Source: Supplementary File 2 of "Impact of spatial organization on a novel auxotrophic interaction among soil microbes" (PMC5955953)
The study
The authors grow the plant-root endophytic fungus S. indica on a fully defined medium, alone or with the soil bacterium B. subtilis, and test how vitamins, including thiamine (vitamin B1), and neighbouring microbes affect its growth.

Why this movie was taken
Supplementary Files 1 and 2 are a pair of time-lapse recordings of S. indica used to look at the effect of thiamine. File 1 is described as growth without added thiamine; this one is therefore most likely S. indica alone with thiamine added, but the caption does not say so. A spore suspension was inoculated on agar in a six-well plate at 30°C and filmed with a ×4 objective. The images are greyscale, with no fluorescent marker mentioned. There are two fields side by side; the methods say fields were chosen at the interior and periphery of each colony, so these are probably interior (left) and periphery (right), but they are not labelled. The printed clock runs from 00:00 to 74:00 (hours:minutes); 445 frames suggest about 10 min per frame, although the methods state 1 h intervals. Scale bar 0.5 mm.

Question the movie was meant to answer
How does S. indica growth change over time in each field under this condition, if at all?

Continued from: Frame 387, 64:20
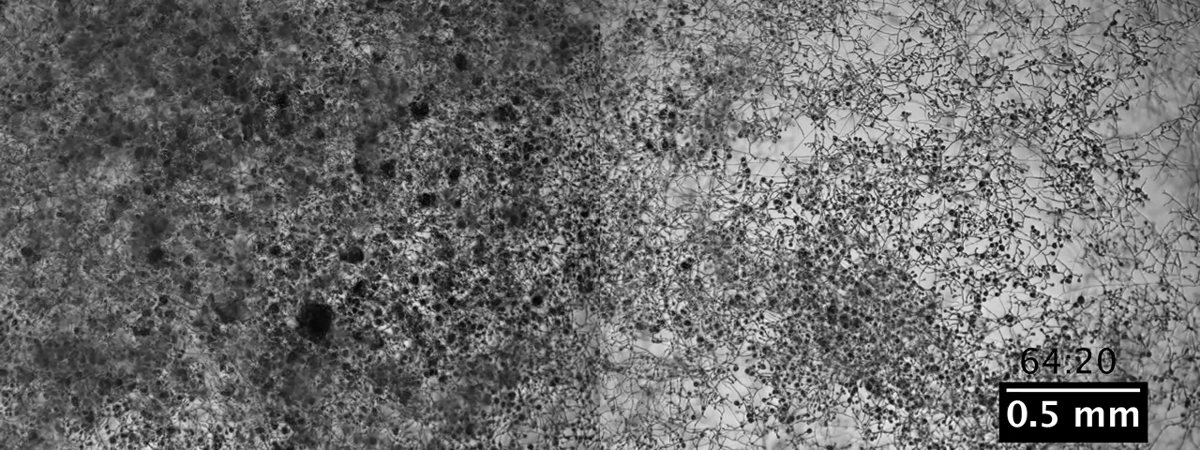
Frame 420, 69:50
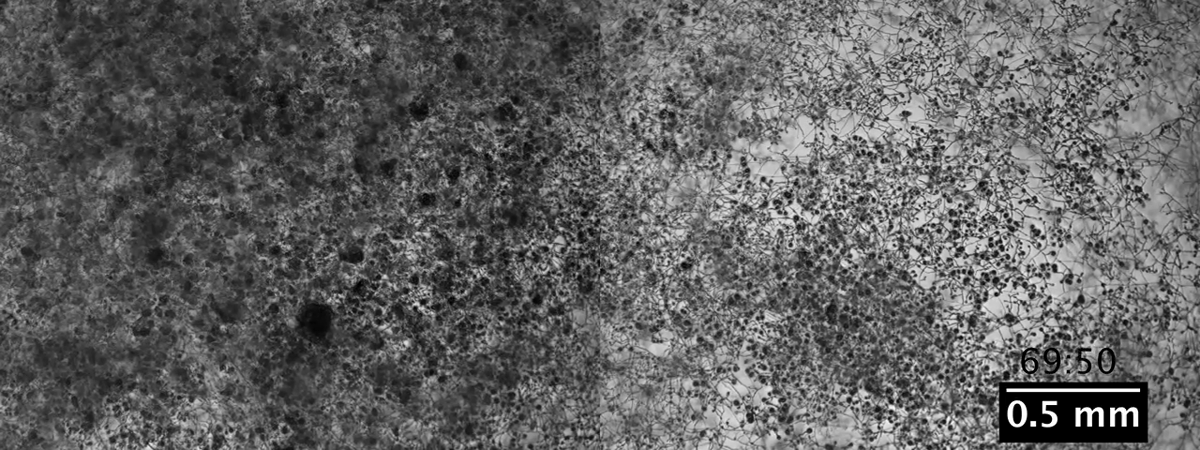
The fungus keeps filling terminal chlamydospore-like cells along its outer branches while the hyphae bearing them stay almost fixed. Around the gaps beside the dense patch at the probable periphery, small tip knobs round up and darken gradually, and about half as many again become dark, distinct bodies. Those already present widen only by about 2 µm, most reaching 13–19 µm. That matches the spores of the original inoculum, typically about 17 µm across, which strengthens their reading as chlamydospores. The gaps keep nearly the same outlines for five and a half hours, so these branches now add volume at their ends instead of colonising the open agar next to them. Reserves are probably still moving from the hyphae into the swellings, although neither transport nor wall thickening is resolved.

Farther out, dark bodies among the partly blurred hyphae increase by a similar proportion, which supports the outward, age-related wave. The inoculum keeps darkening, by roughly 15%, and its detail fades, probably because hyphae or swollen cells accumulate outside the focal plane. Depletion of another nutrient remains an alternative trigger; thiamine shortage is less likely, since the colony described as lacking it stopped growing without such swellings at its edge.

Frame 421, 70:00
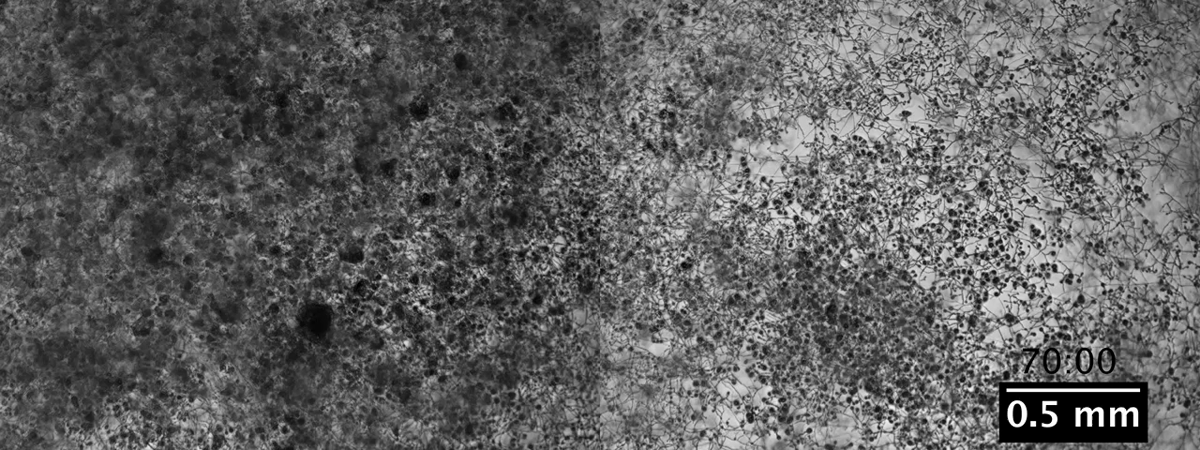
The fungus does not visibly change over these ten minutes. Around the gaps beside the dense patch at the probable periphery, the dark, round bodies keep their positions and sizes, the small knobs among them have not clearly rounded up further, and the thin hyphae crossing the open agar end where they did at 69:50. An early runner would have added over 20 µm, so no tip in clear view is exploring at that pace.

This fits terminal cells that take hours to swell, and it cannot show whether filling or wall thickening has finished. The bodies also stay attached in their groups, with no sign of release or of new germ tubes. The inoculum's mesh and clumps look the same, and the interval adds nothing about thiamine or other nutrients.

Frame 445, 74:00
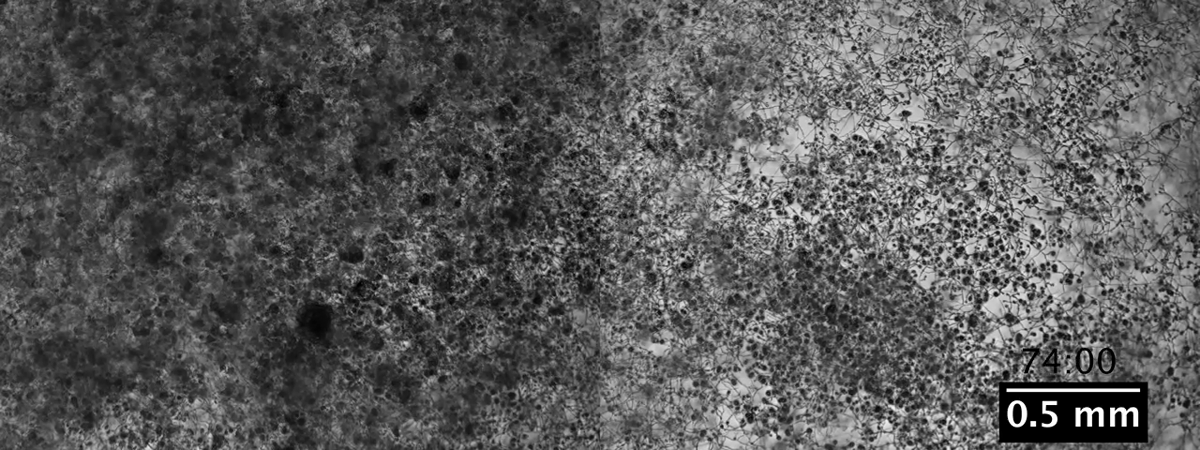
The fungus ends the recording still maturing terminal cells, with almost no outward exploration in clear view. Around the gaps beside the dense patch at the probable periphery, more tip knobs become round and dark than at 70:00, by roughly 15%, while bodies already present gain little or no width and stay mostly 13–19 µm across, the size of the inoculated spores. The gaps keep their outlines, and the hyphae crossing them hold their course. Farther out, knobs on the partly blurred hyphae become more distinct, again supporting a wave of differentiation that follows branch age, though the darkening background adds to this impression. Filling of the older swellings has probably neared completion, with any further investment going into reserves or walls too fine to resolve here.

The inoculum's mesh darkens by about another 10% and its clumps stand out less, perhaps because hyphae or swollen cells still accumulate out of focus. No germ tubes or released spores are visible. The fungus has thus gone from exploration through branching to probable chlamydospore formation. In the paired recording, described as lacking added thiamine, the inoculum mesh was nearly static by 28:00, its edge later stopped too, and no such swellings formed there, so sustained growth and the later swelling probably depend on thiamine supply, as far as one colony of each can show.

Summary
*S. indica* extends hyphae at their tips, multiplies tips by branching, then probably stores reserves in terminal chlamydospores. At 00:00 the inoculum held spores, clumps and sparse hyphae; the probable periphery was nearly bare. Branches appeared in the inoculum by about 01:10 and built a mesh without a lag, and leading hyphae entered the periphery from about 02:00. These runners explored at about 85–90 µm per hour, later 130–190, and lateral tufts filled ground behind them. By 34:50 rounded bodies were numerous in the inoculum and appearing in the oldest peripheral patches. At 45:00 tufts had merged into a mesh; short outer laterals crept at about 15 µm per hour while one branch at the far edge still ran at about 95. From about 49:40 the sparse outer branches swelled at their tips, and those beside the gap had almost stopped extending by 55:00. Terminal bodies then rounded up and darkened until 74:00, most reaching 13–19 µm, the size of the inoculated spores. No germ tubes or spore release were visible. The sequence suggests resources moved from exploration to branching and then storage, though transport and wall thickening were not resolved.

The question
Growth changes in both fields. In the inoculum, sparse hyphae (00:00) become a dense mesh with many rounded bodies (34:50), which darkens and blurs by 74:00, so late growth there cannot be measured. In the probable periphery, bare agar (00:00) is crossed by runners and filled by tufts (34:50, 45:00); extension nearly stops beside the gap by 55:00, and swollen terminal cells dominate by 74:00. The paired recording (File 1), described as lacking added thiamine, starts almost as fast, falls behind from about 09:20–18:40, has a nearly static inoculum mesh by 28:00 and stops extending at its edge by about 40:00, with roughly one sixth of the visible peripheral hyphal length at 44:20 and no swellings there. This fits a fungus that cannot make thiamine [PMC11440039] living first on spore stores. It remains one colony of each, and neither this movie's treatment nor the field identities are labelled, so replicate colonies are still needed.

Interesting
1. Swelling spreads outward from the inoculum, reaching sparse branches beside open agar by 55:00 and the outermost edge only later. Branch age or diffusing depletion could set its timing, more plausibly than crowding alone; thiamine shortage is unlikely, because the paired colony stalled without swelling at its edge. I am fairly sure of the wave and unsure of its cause; the match in size to inoculated spores supports chlamydospores without proving them. Test: add fresh medium locally near 45:00; stain walls and lipids, then assay germination.

2. Apices seem to share a limited supply. Runners outpace tufts severalfold: one tuft front gained only about 0.1 mm in nine hours. One runner tip stopped for an hour (30:00–31:00) when a branch arose about 60 µm behind it, then resumed. Yet the first leader sped up while branching farther back, so distance from the tip may matter. The contrasts are clear; the mechanism is a guess. Test: image vesicles with FM4-64, and sever individual branches to see whether their siblings accelerate.

3. Agar gaps beside dense mycelium persist from 45:00 to 74:00. Hyphae may avoid neighbours, meet depleted agar, or simply have stopped extending when tips swelled. The persistence is clear, the cause uncertain. Test: place fresh spores or nutrients in gaps and track hyphal direction.

